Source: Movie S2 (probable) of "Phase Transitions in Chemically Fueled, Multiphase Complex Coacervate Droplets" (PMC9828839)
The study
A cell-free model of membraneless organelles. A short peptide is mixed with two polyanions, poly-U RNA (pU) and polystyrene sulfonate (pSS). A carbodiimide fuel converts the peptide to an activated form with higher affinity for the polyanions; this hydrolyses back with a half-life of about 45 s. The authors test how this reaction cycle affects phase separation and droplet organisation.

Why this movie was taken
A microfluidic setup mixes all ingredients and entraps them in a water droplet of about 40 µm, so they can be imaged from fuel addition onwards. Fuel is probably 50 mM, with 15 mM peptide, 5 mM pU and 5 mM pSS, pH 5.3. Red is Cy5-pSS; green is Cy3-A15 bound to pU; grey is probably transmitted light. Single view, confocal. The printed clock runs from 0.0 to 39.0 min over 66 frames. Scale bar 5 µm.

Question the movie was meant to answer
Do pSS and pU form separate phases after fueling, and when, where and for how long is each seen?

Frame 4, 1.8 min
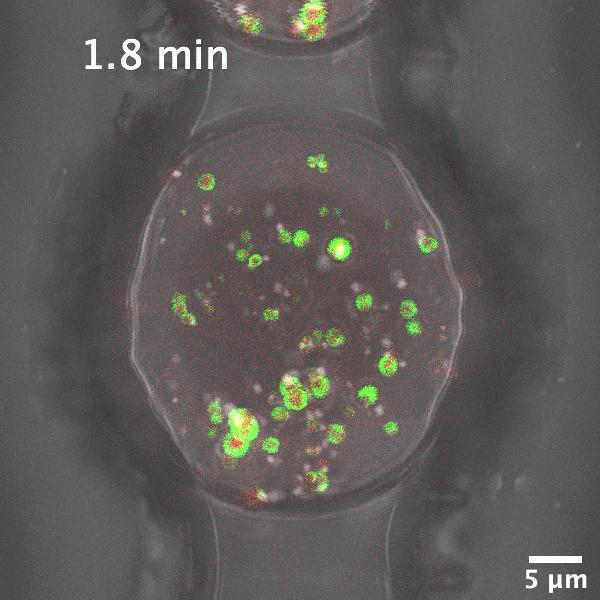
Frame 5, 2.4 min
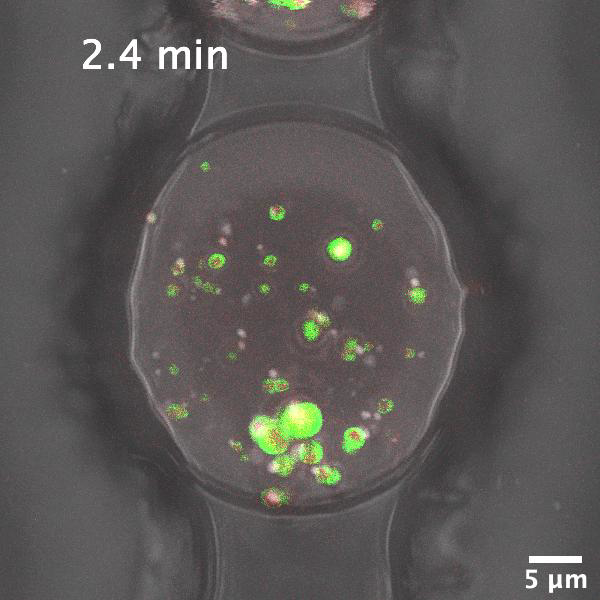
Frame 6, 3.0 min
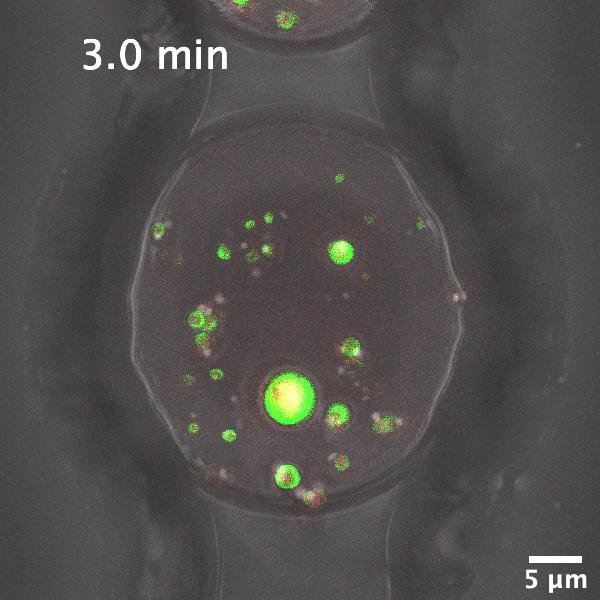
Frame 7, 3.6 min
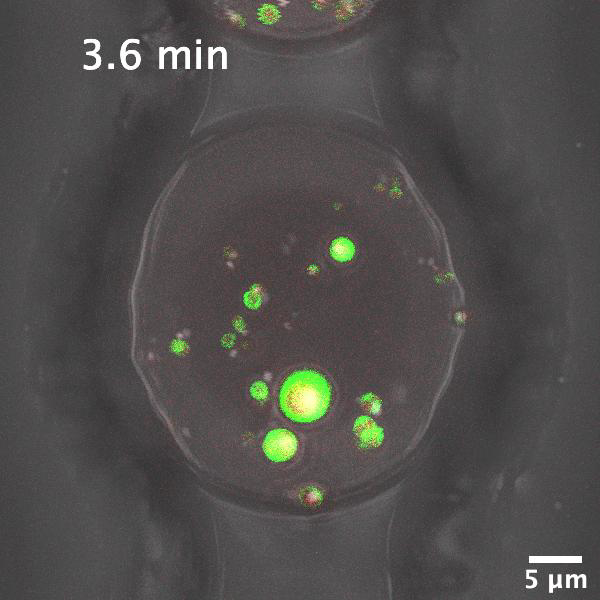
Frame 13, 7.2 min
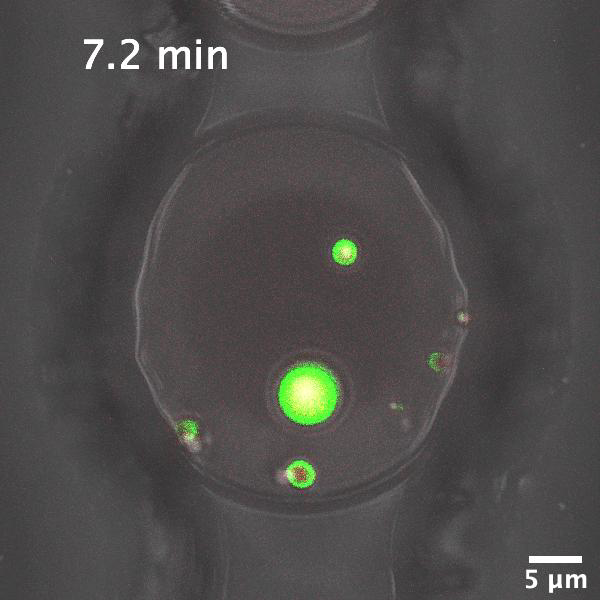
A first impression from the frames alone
Coacervates and a wall particle stay pinned far below free diffusion, then let go around 18 min. Seen: the roughly 2.2 µm coacervate keeps one place from 1.8 to 17.4 min. The dominant one holds within a fraction of a micron from 3.6 to 7.2 min and moves little from 10.8 to 17.4 min. A small bright Cy5-bearing particle, not described in the notes, sits at one point on the right wall from about 3 min to 17.4 min and is missing at 18.6 min, when the parked coacervate is also moving and Cy3-A15 has just vanished. Established: by Stokes-Einstein, a free 2.2 µm sphere in water should wander roughly 4 µm per axis in each 36 s interval, and a 5.6 µm sphere about 2 µm. Inference: these bodies were attached to, or wetting, the droplet's boundary, and the attachment weakened near the time pU signal was lost. A coacervate surface that becomes less adhesive as activated peptide or pU falls would release them together; a new flow that sheared them off would look the same. If the dominant one was attached, its turning crescent more likely reflects internal liquid motion than rotation of the whole sphere.

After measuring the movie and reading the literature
Stuck droplets break free as RNA fades
In a water bubble, three artificial droplets stayed nearly still for minutes beside moving neighbours and came loose together as the RNA signal ran out, and in a second movie one droplet came loose while its RNA shell peeled off; the cause was not tested.

The tests that would show why these bodies stick and let go (a z-stack, a pU-free microfluidic control, inert tracers) were not available, and one partial test, shell-less droplets in what appear to be bulk wells (s008), came out against a general role for pU.

What is seen is solid. Coacervates this small should wander micrometres between frames 36 s apart, and other bodies in the same frames moved at least 2.7-2.9 µm (median; n=109 and 14 body-intervals). Three bodies did not. The parked coacervate stayed within 0.16 µm (SD) from 1.8 to 17.4 min, about 650 times below free diffusion, and a particle on the right wall within 0.12 µm, after drift correction. The dominant coacervate was still early and again from 10.8 to 17.4 min, but moved about 3 µm in between.

Between 17.4 and 18.0 min, 3 of 3 let go, in one event. The coacervates jump 2.2 and 2.5 µm in different directions, and a body like the wall particle appears about 4 µm inside the wall. The Cy3 signal reporting pU in the dominant body has just reached background. The chip did not jump.

One other movie can test this, and it repeats (1 of 1 droplet). In s003 a coacervate with a pU shell holds its place for over 5 min with a flat mean squared displacement, then wanders 15- to 35-fold more at the shortest interval as the shell peels off. Somewhat larger steps begin just before visible detachment. In both movies the freed bodies diffuse at about a quarter of the bulk-water value, as expected near a wall (inference).

I infer attachment to the water droplet's boundary (about 80%). That loss of the pU phase caused release is less certain (about 40%). Against it: the wall particle had no measurable Cy3 for ten minutes before leaving; the parked body lost most of its Cy3 at 7.8 min and stayed, though display gain may contribute; the dominant moved while Cy3-positive; pU-rich satellites moved freely. A wider fall in adhesion as activated peptide declines is almost as likely, and a new flow is not excluded, since bodies drift together after about 21 min.

The source paper reports shell detachment but, in the text read and in Figures 2, S7 and S8, nothing on pinning or release. The nearest paper opened, PMC6618027, shows coacervates attached to a proteinosome wall and relocated by added salt. What is left as new is release without an outside change, late in a fuel cycle, in two water droplets.

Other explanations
1. Fall in adhesion of the whole peptide-rich surface, pU only a marker: about 35%. For: the Cy3-negative wall particle, the late release of the parked body after most of its Cy3 had gone. Against: in s003 release coincides with visible shell detachment.
2. New flow shearing bodies off at 18 min: about 20%. For: simultaneous release; collective upward drift of about 15 µm from about 21 to 24 min. Against: satellites already moved before 18 min; first displacements differ in direction (parked right and down, dominant right and slightly up, wall body left); no chip jump; s003 release goes with its own shell loss. No tracers, so not excluded.
3. High viscosity or absence of Brownian motion before 18 min: under 3%, excluded by moving satellites.
4. Focus loss, stage drift, repeated frames: under 3% for the coacervates; about 10% for the wall particle merely leaving focus.
5. Gravity holding bodies on a curved floor: about 10% as sole cause; it does not give sub-0.2 µm immobility at three places.
6. A chip-wall defect or dust: about 10%, wall particle only.

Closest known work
Nearest, PMC6618027 (opened at keyword passages): coacervates assemble against the oppositely charged inner membrane of a proteinosome and added NaCl relocates them into the lumen. Same: attachment to the container's inner surface, reversed by weakening attraction. Left as new: release without any outside change, late in a fuel-driven cycle, with pinned and free motion measured (2 water droplets).
PMC9400878 (opened at keyword passages): tracks fuel-driven coacervates in microfluidic droplets, finds they do not move far between fusions, and concludes there is no convection and only Brownian motion. The passages found report no pinning or release.
PMC10203268 and PMC9354246 (abstracts only): condensate-membrane wetting tuned by salinity, composition or interaction strength. PMC12232295 (abstract only): a surface-active protein alters wetting between coacervate phases. The search was short (2 queries).

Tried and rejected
Stage drift and duplicate-frame check: drift explains the 0.4 µm shift at frames 12-18, not the release. Water-droplet geometry at frames 30-31: no step in side walls or lower inner ring; the upper inner-ring edge was too noisy in some frames to use. Whole-droplet centroid in s003 was noisier than the core and rose slowly with lag (3.4, 5.1, 6.3 px2), partly from shell swelling; the core was used. Linking in the crowded, red-only s004 was unreliable, so no claim is drawn. s008 as a test of pU as the only adhesive came out against it: 0.4-6 px2 per axis at 36 s (about 0.003-0.04 µm2) for shell-less droplets. The turning-crescent claim was not tested.

